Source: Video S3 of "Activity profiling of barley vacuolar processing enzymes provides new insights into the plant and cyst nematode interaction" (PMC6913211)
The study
The authors examine vacuolar processing enzymes (legumains) in barley roots and leaves infected with the cereal cyst nematode Heterodera filipjevi. Because these enzymes can also help make cyclotides, they separately test what the cyclotide kalata B1 does to nematode juveniles outside the plant.

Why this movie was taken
It belongs to a set comparing the behaviour of pre-parasitic second-stage juveniles in different liquids: barley root extract, kalata B1 solution and sterile water. This one is the sterile water condition, with no additives, after 5 min incubation at room temperature. It is a single-panel light microscope view of an unlabelled juvenile; no fluorescent marker or dye is described, so colours do not report a probe. The behaviours of interest to the authors are movements of the head and of the stylet (the mouth spear). Frame interval, total real duration and scale are not stated.

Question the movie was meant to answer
What do the head and stylet of a juvenile do in sterile water, and does this change during the recording?

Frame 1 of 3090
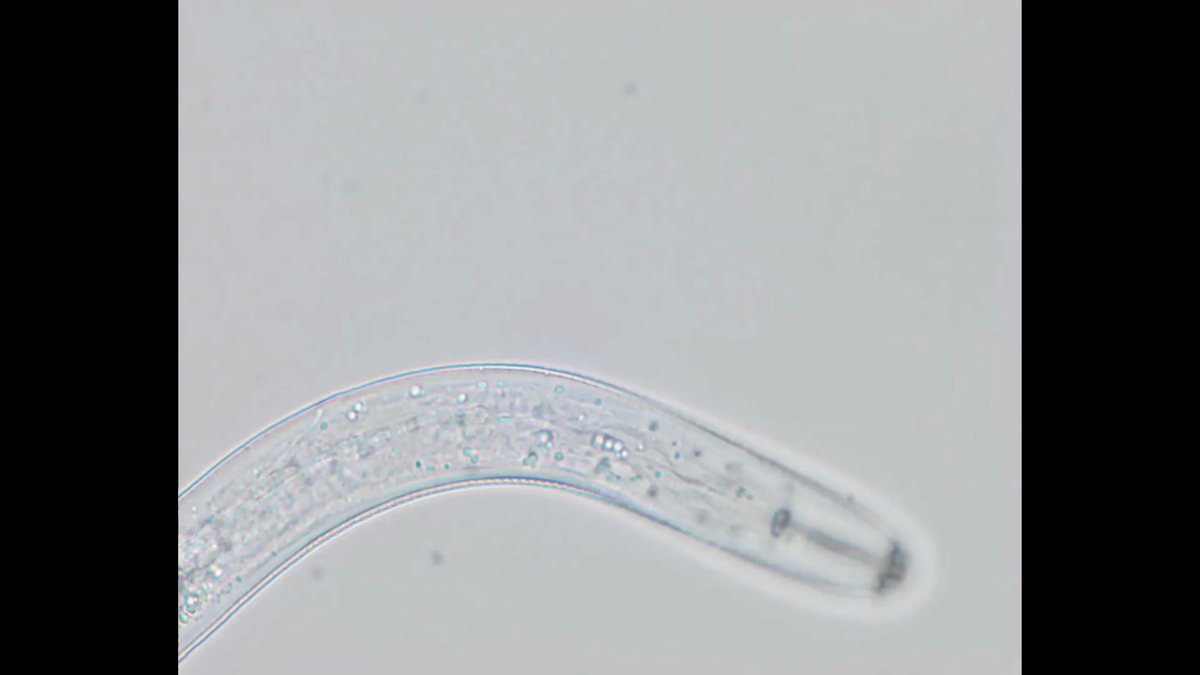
The animal is an infective second-stage juvenile of *Heterodera filipjevi*, a non-feeding stage that lives on stored lipid until it enters a cereal root. Its tool for entry is the stylet, a hollow cuticular spear. In plant-parasitic nematodes generally, protractor muscles run from the basal knobs to the stiff head skeleton. Their contraction drives the spear out through the lips, and elastic recoil returns it when they relax. Behind it, the pharynx carries gland secretions forward, and body wall muscles working against the pressurised body cavity bend the head and trunk. Host chemicals sensed by amphids at the head can trigger probing, so sterile water shows how much head and stylet movement occurs without host extract or kalata B1.

Here the stylet appears retracted: its knobs sit well behind the dark head skeleton, the shaft lies along the midline between them, and no tip projects beyond the lips, although the head is slightly out of focus. The smooth cuticle and rounded, unwrinkled outline suggest that internal pressure is intact. The trunk holds a gentle bend, and the refractile droplets are probably lipid reserves, densest in the trunk farther back. One frame cannot tell whether the animal is resting or caught mid-movement.

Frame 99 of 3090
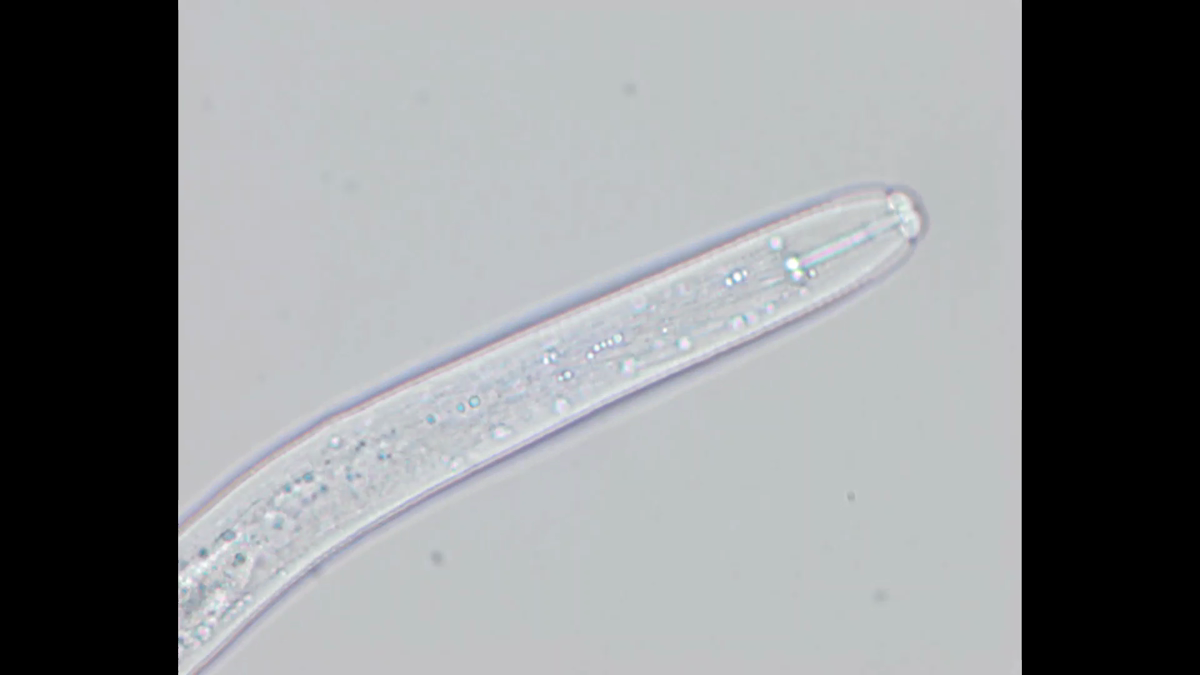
The juvenile is alive and actively moving its head: the anterior body swings out of its bend until it is nearly straight, while the trunk farther back hardly shifts. The movement starts slowly, is fastest midway, then slows as the head reaches its new direction. Body wall muscle on the outer side of the original bend probably shortened while the opposite side relaxed, with internal pressure keeping the body from buckling. The remaining curve is shallower and lies farther back, which fits either simple unbending or the start of a backward-travelling locomotory wave.

The stylet takes no visible part. Its knobs keep about the same distance from the head skeleton and no tip emerges, so the protractors show no sign of a thrust in these views. Head bending can therefore occur without probing, and without host extract. The switch of the stylet and head skeleton from dark to bright reflects focus, perhaps because the head also tilted in depth.

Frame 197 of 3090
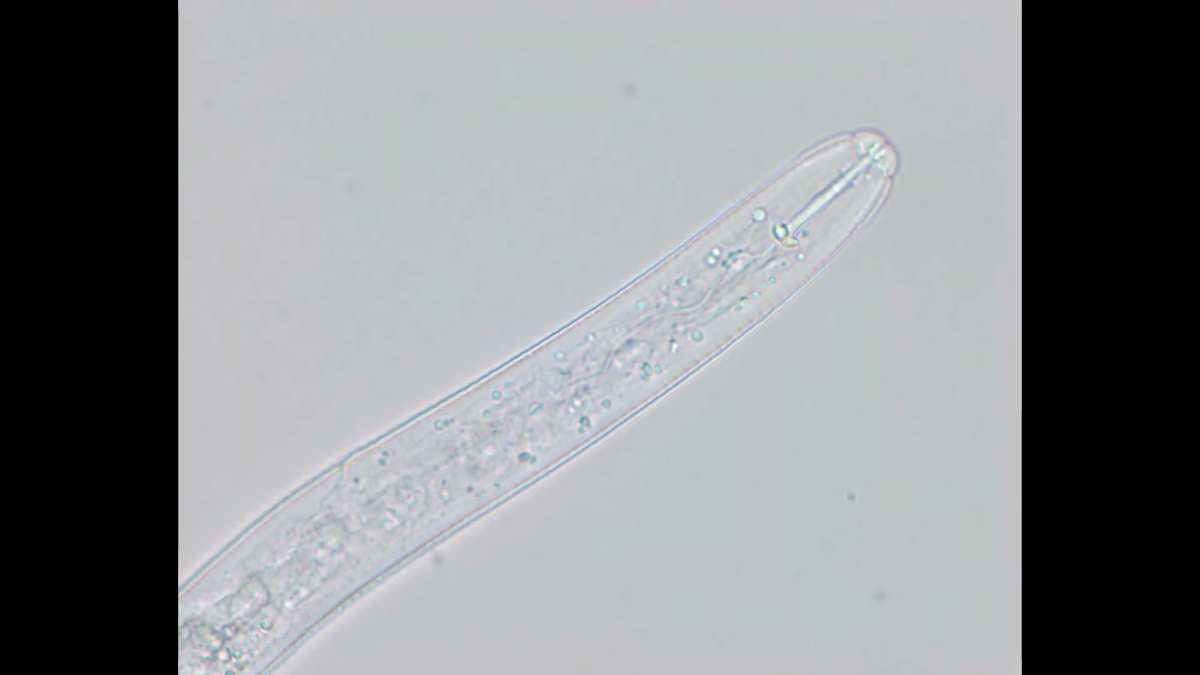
The juvenile carries its head turn past straight into a shallow counter-bend, so the anterior body now forms a slight S with the older curve behind it. It turns in two steps: a slow swing, a pause with the head nearly still, then a further turn that also shifts the trunk. That weakens simple unbending and favours alternating muscle activity along the body, although it has not clearly travelled forward.

A notch in the cuticle, with a fine duct leading inward, sits about five stylet lengths behind the lips and is probably the excretory pore. If so, that side is ventral, and ventral muscles probably now shorten near the head while dorsal muscles relax.

The stylet stays retracted, with its knob-to-head distance unchanged and no tip emerging. Better focus reveals a winding line behind the knobs, probably the pharyngeal lumen, whose slack would accommodate stylet thrusts.

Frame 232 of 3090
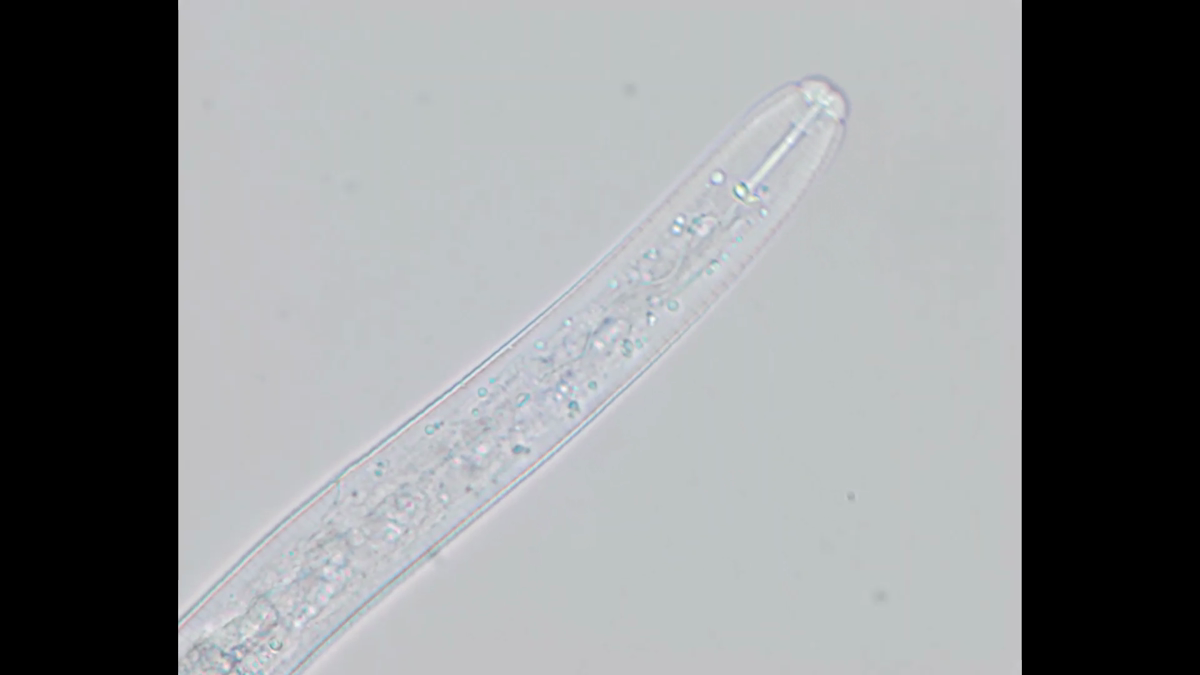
After a brief pause the juvenile resumes its turn toward the presumed ventral side, then slows again. This time much of the anterior body swings almost as one piece. The head moves farthest, the presumed excretory pore stays nearly in place, and the trunk behind it shifts the opposite way. The counter-bend deepens only slightly and the older curve flattens a little, so local ventral shortening near the head probably explains only part of the turn. Muscle activity farther back, out of view, may be turning the body about this region. A backward-travelling wave is still not demonstrated.

The head also seems to tilt in depth: its outline softens while the trunk edge stays sharp. Cuticular annulations come into view along the opposite flank; in nematodes such rings help the stiff cuticle flex.

The stylet simply rides with the head, with no knob advance or emerging tip, so the juvenile reorients without visible probing.

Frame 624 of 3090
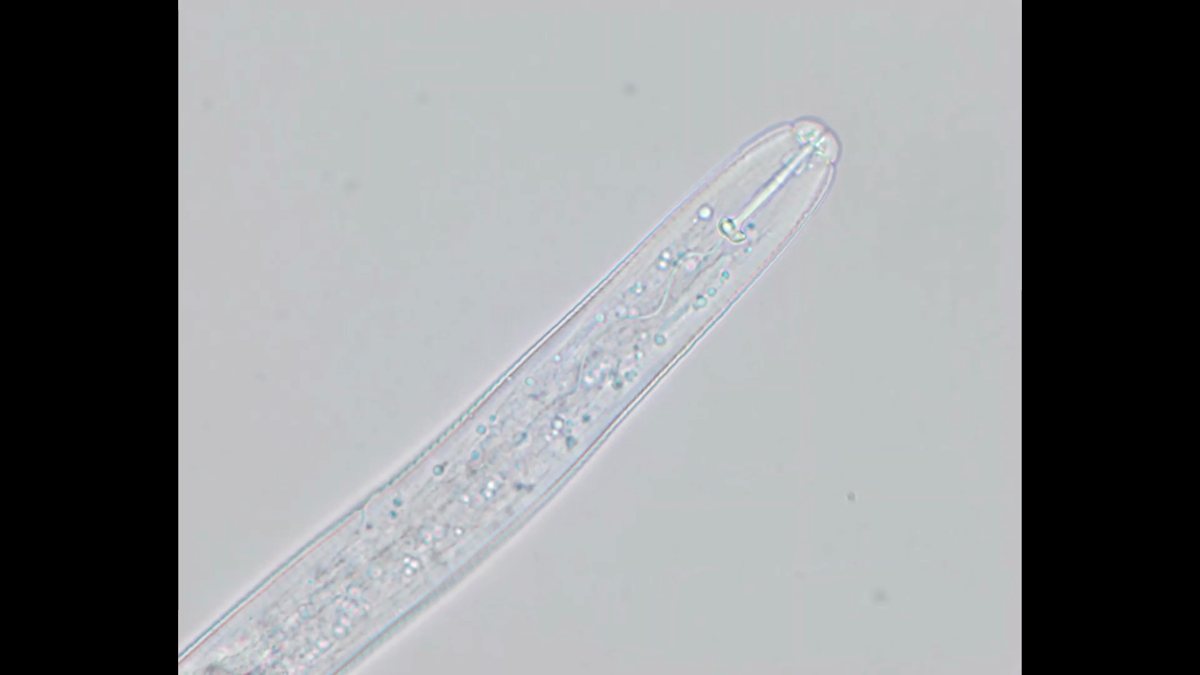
The juvenile reverses its head turn, so it is sweeping back and forth in sterile water. The head first swings farther to the presumed ventral side and nearly pauses there. It then returns quickly toward the opposite side while the trunk behind the presumed excretory pore largely keeps its direction, leaving a dorsal bend between them. The trunk realigns afterward and that bend flattens, while a mild ventral bend appears behind the head.

Dorsal muscles in the anterior body probably shorten first, with muscles farther back following. This head-before-trunk order favours a backward-travelling wave more than earlier frames did, although one reversal with most of the body unseen cannot prove locomotion. In nematodes, such sweeps can also let the amphids sample different directions.

The stylet remains retracted throughout. Its knobs keep their distance from the lips, and the winding pharyngeal lumen shows no clear straightening that would accompany a thrust. Head activity therefore continues without visible probing.

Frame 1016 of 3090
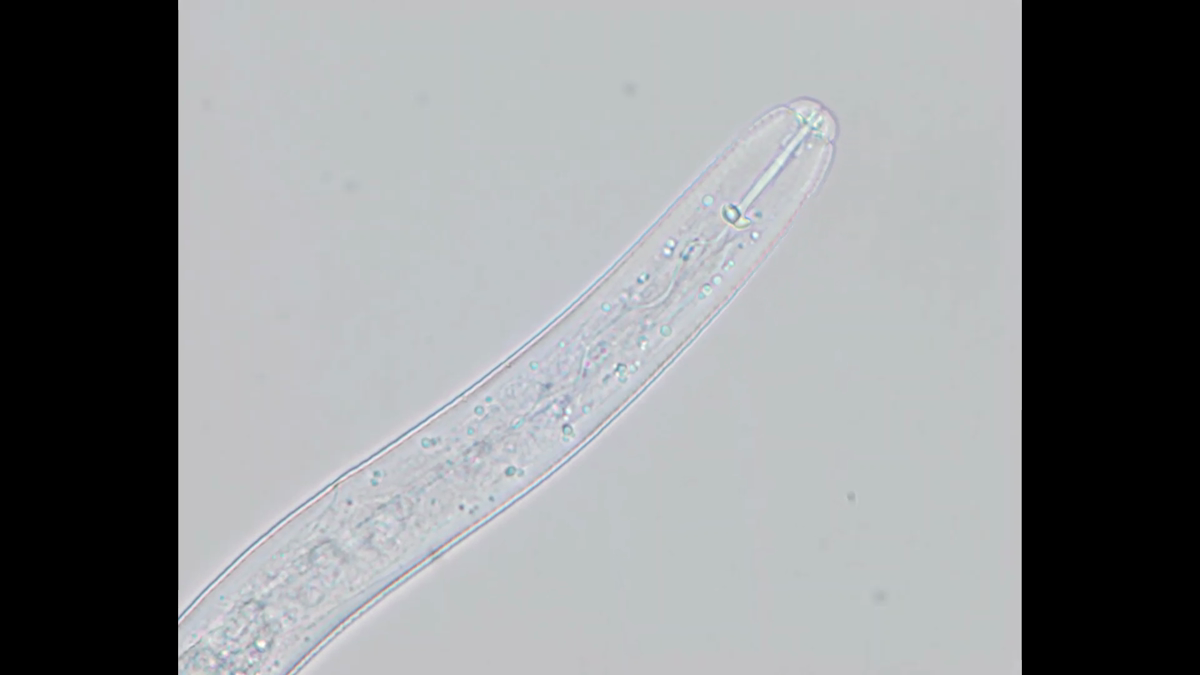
The juvenile makes one more broad head sweep, then swings its head from side to side through only about 5–7°, with the body held in an S. The head first turns about 15° further to the presumed dorsal side, tilting in depth as its structures lose focus, then returns ventrally by a similar angle. It then drifts dorsally and returns ventrally twice more, before slowing almost to a hold. A ventral bend now lies behind the head. A dorsal bend near and behind the presumed excretory pore gradually deepens.

Ventral muscles in the anterior body and dorsal muscles farther back are probably shortened together. Finding the dorsal curvature farther back after the head has reversed supports a backward-travelling wave. The small swings, however, move the head much more than the trunk, so alternating muscles close behind the head probably drive them. The pore barely moves and ends slightly farther back, so this bending produces no clear forward progress. Poor grip in water is one possible reason; a stationary postural bend is another.

The stylet still shows no thrust: its knob-to-lip distance is steady, even during the large sweep, and the pharyngeal lumen keeps its slack. The smaller swings may be a quieter spell rather than lasting decline.

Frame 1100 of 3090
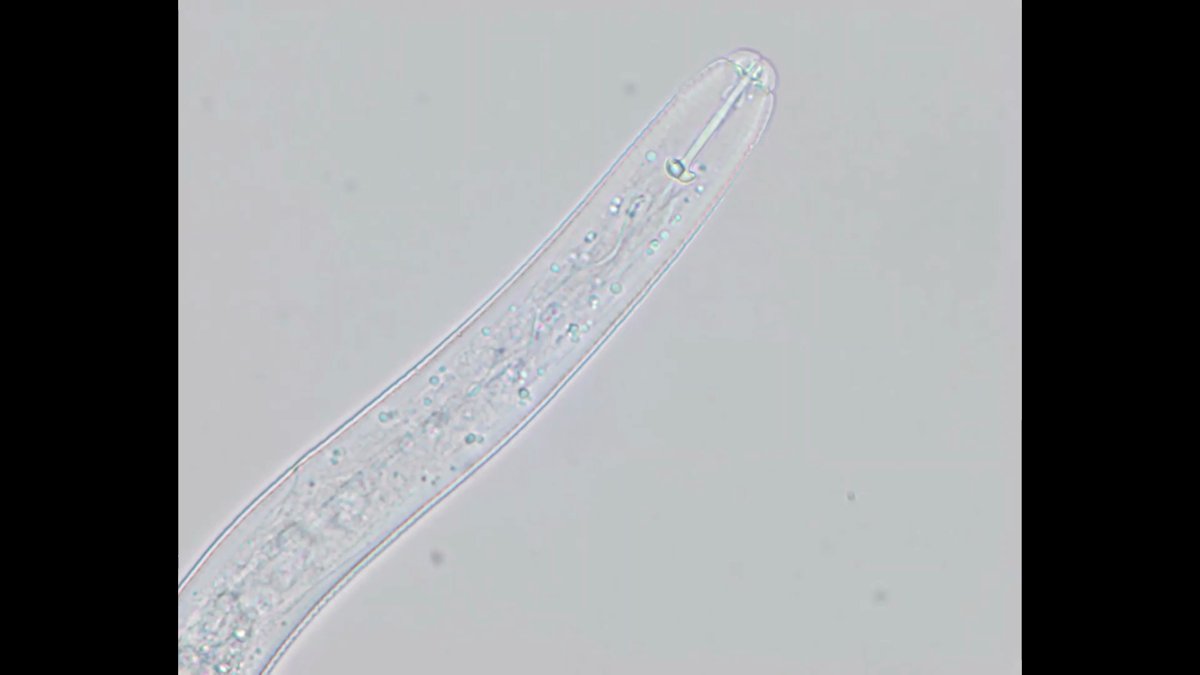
The juvenile resumes reorienting with a modest swing toward its presumed ventral side, so the lull noted earlier was not a stop. The head starts slowly, moves fastest midway, then nearly halts, while the trunk around the presumed excretory pore makes much of its shift later and partly flattens the new ventral bend behind the head. This head-before-trunk order again suggests ventral shortening that begins in front and spreads backward. However, nearly the whole visible body turns a few degrees in the same direction with its S largely kept, so muscles farther back, out of view, probably contribute.

The pore also slides sideways and slightly backward by about a third of a stylet length. The small dark specks that stay fixed lie in the optics and not in the water, so a shift of the stage could add to this slide. The bending turns the animal without clearly advancing it, which would suit weak grip in liquid.

The stylet is in sharp focus and stays retracted: its knobs keep their distance from the lips, and the pharyngeal lumen behind them keeps its winding slack. The juvenile turns without visible probing.

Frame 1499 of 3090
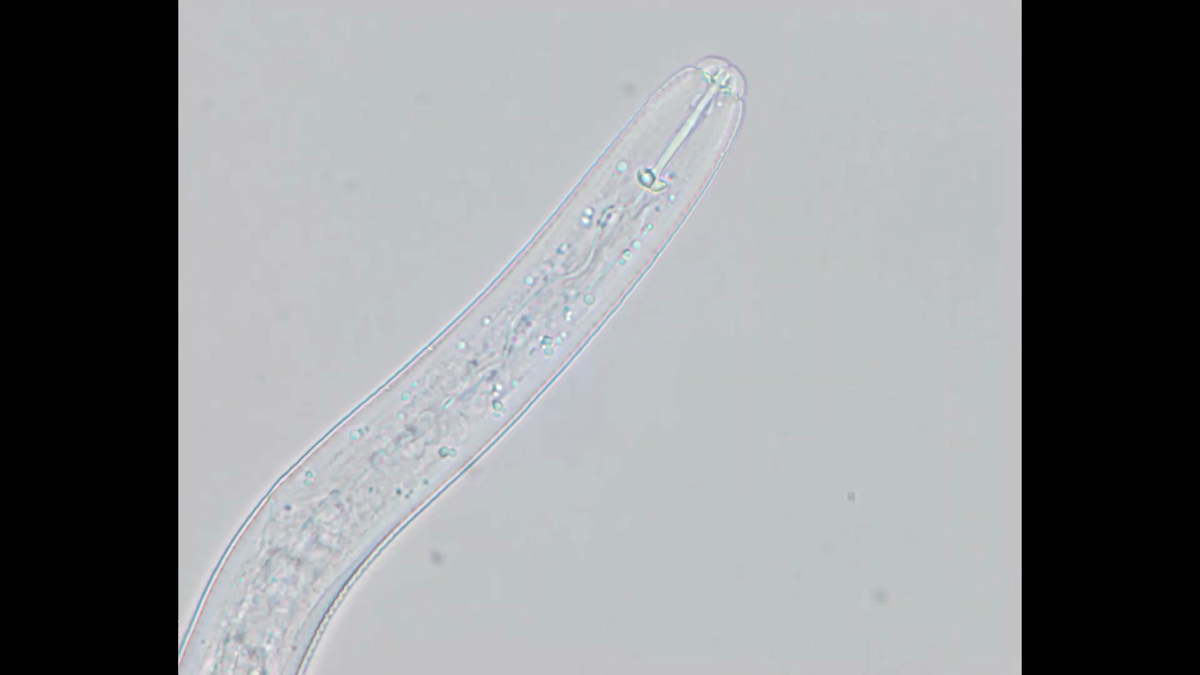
The juvenile keeps adjusting its head in small swings while its dorsal bend near the presumed excretory pore deepens. Dorsal muscles there probably shorten more strongly: the trunk behind the pore turns away from the line of the anterior body, and the inner flank of the curve shows beaded annulations, as folding cuticle would. The head changes pace several times. A slight ventral swing and partial return are followed by a second ventral swing; the head then drifts dorsally by roughly 8° over about 200 frames, as if ventral tone were slowly fading. A quicker ventral swing of about 10° ends this drift and is partly undone. Since the trunk hardly turns with it, muscles just behind the head probably drive that swing.

The head finishes pointing almost where it began. Head and pore both lie farther back by a fraction of a stylet length, but with only fixed specks in the optics for reference, neither reversal nor slippage can be told from a stage shift. No travelling wave is clear.

The stylet stays retracted, with unchanged knob-to-lip distance and a slack pharyngeal lumen. In water, activity continues as small body adjustments without visible probing.

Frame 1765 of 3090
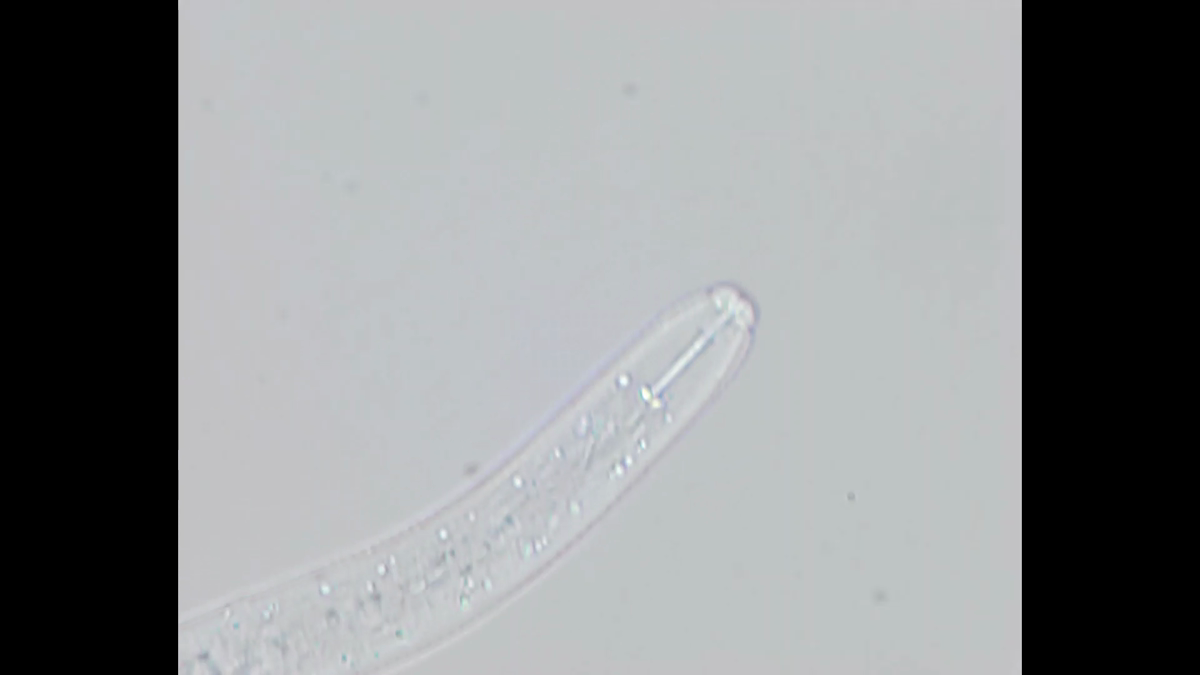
The juvenile swings its head about 15° dorsally and nearly halts, with the trunk's dorsal bend still held and slightly deepening. It next appears with the opposite, ventral bend. Droplets flanking the stylet knobs keep their sides, so the body has bent the other way without rolling, probably with ventral muscles shortened and dorsal muscles relaxed. But the whole change, including a switch in focus, happens within at most six frames, whereas earlier turns passed through intermediate postures over dozens of frames. A cut or pause in recording is more likely than a sudden strike, so whether the old bend travelled backward or simply relaxed was not recorded.

After the jump the animal holds its ventral bend almost still. The whole anterior body then slides sideways and backward by about two stylet lengths with that bend largely kept, while focus sweeps through the cuticle surface and back. A body carried along unchanged as focus is altered suggests that the observer moved the stage, although a pull from muscles out of view is not excluded.

The stylet is retracted at a steady knob-to-lip distance wherever it can be seen; it is hidden for a few frames during the slide, and any probing during a gap would be unseen.

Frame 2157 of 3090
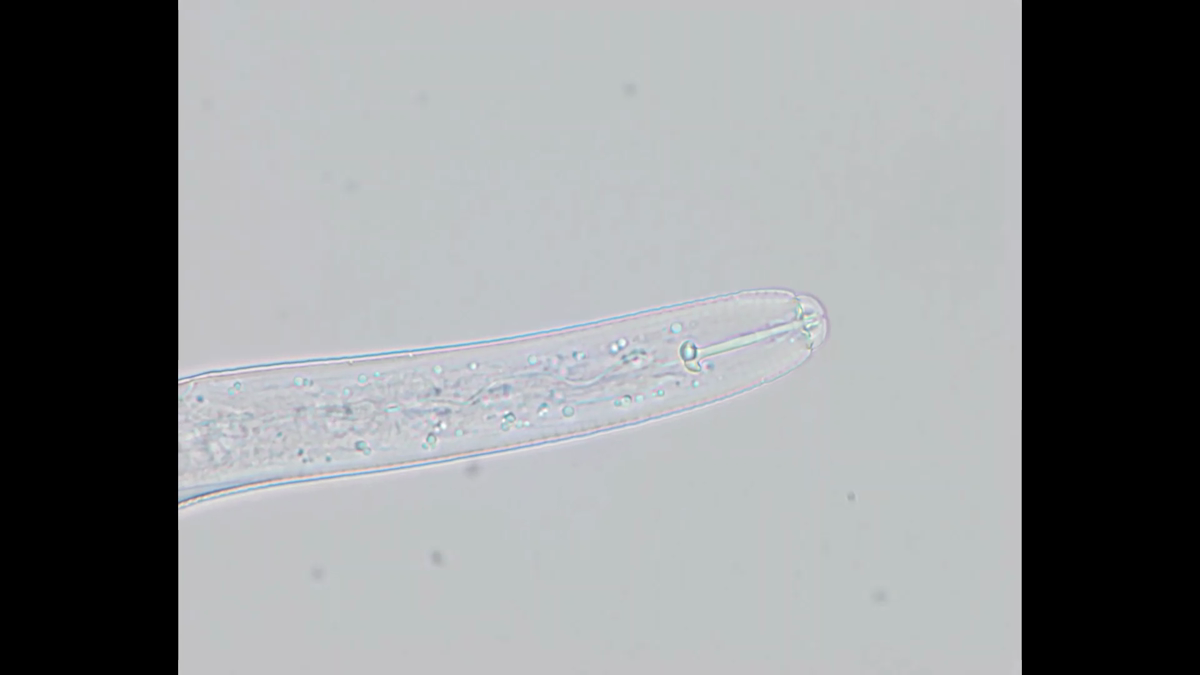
The juvenile unwinds its ventral bend and sweeps the head back dorsally through roughly 45°, fastest at first and slowing almost to a stop. It then reverses and turns ventrally by about 17°, quickly in the middle, before settling. During the dorsal sweep the trunk moves toward the other side as the head swings, so part of the turn looks like pivoting. One step is different: lips, neck and trunk jump together by more than a third of a stylet length within six frames, so the stage was probably moved and the pivot is exaggerated. A gentle dorsal bend appears at the back of the visible body while the anterior part straightens, and at the dorsal limit a slight ventral flexion forms just behind the head. Anterior dorsal muscles probably drive the first swing, with ventral ones then taking over near the head and carrying it back. This pattern fits alternating bends starting in front, but muscles out of view could also swing the trunk.

With the stage probably moving, no gain or loss of ground can be read from this stretch. Activity is a slow, broad sweep and return, followed by a calmer hold.

The head briefly tilts in depth, yet the stylet stays retracted: knob-to-lip distance is steady and the pharyngeal lumen keeps its slack. No probing is visible.

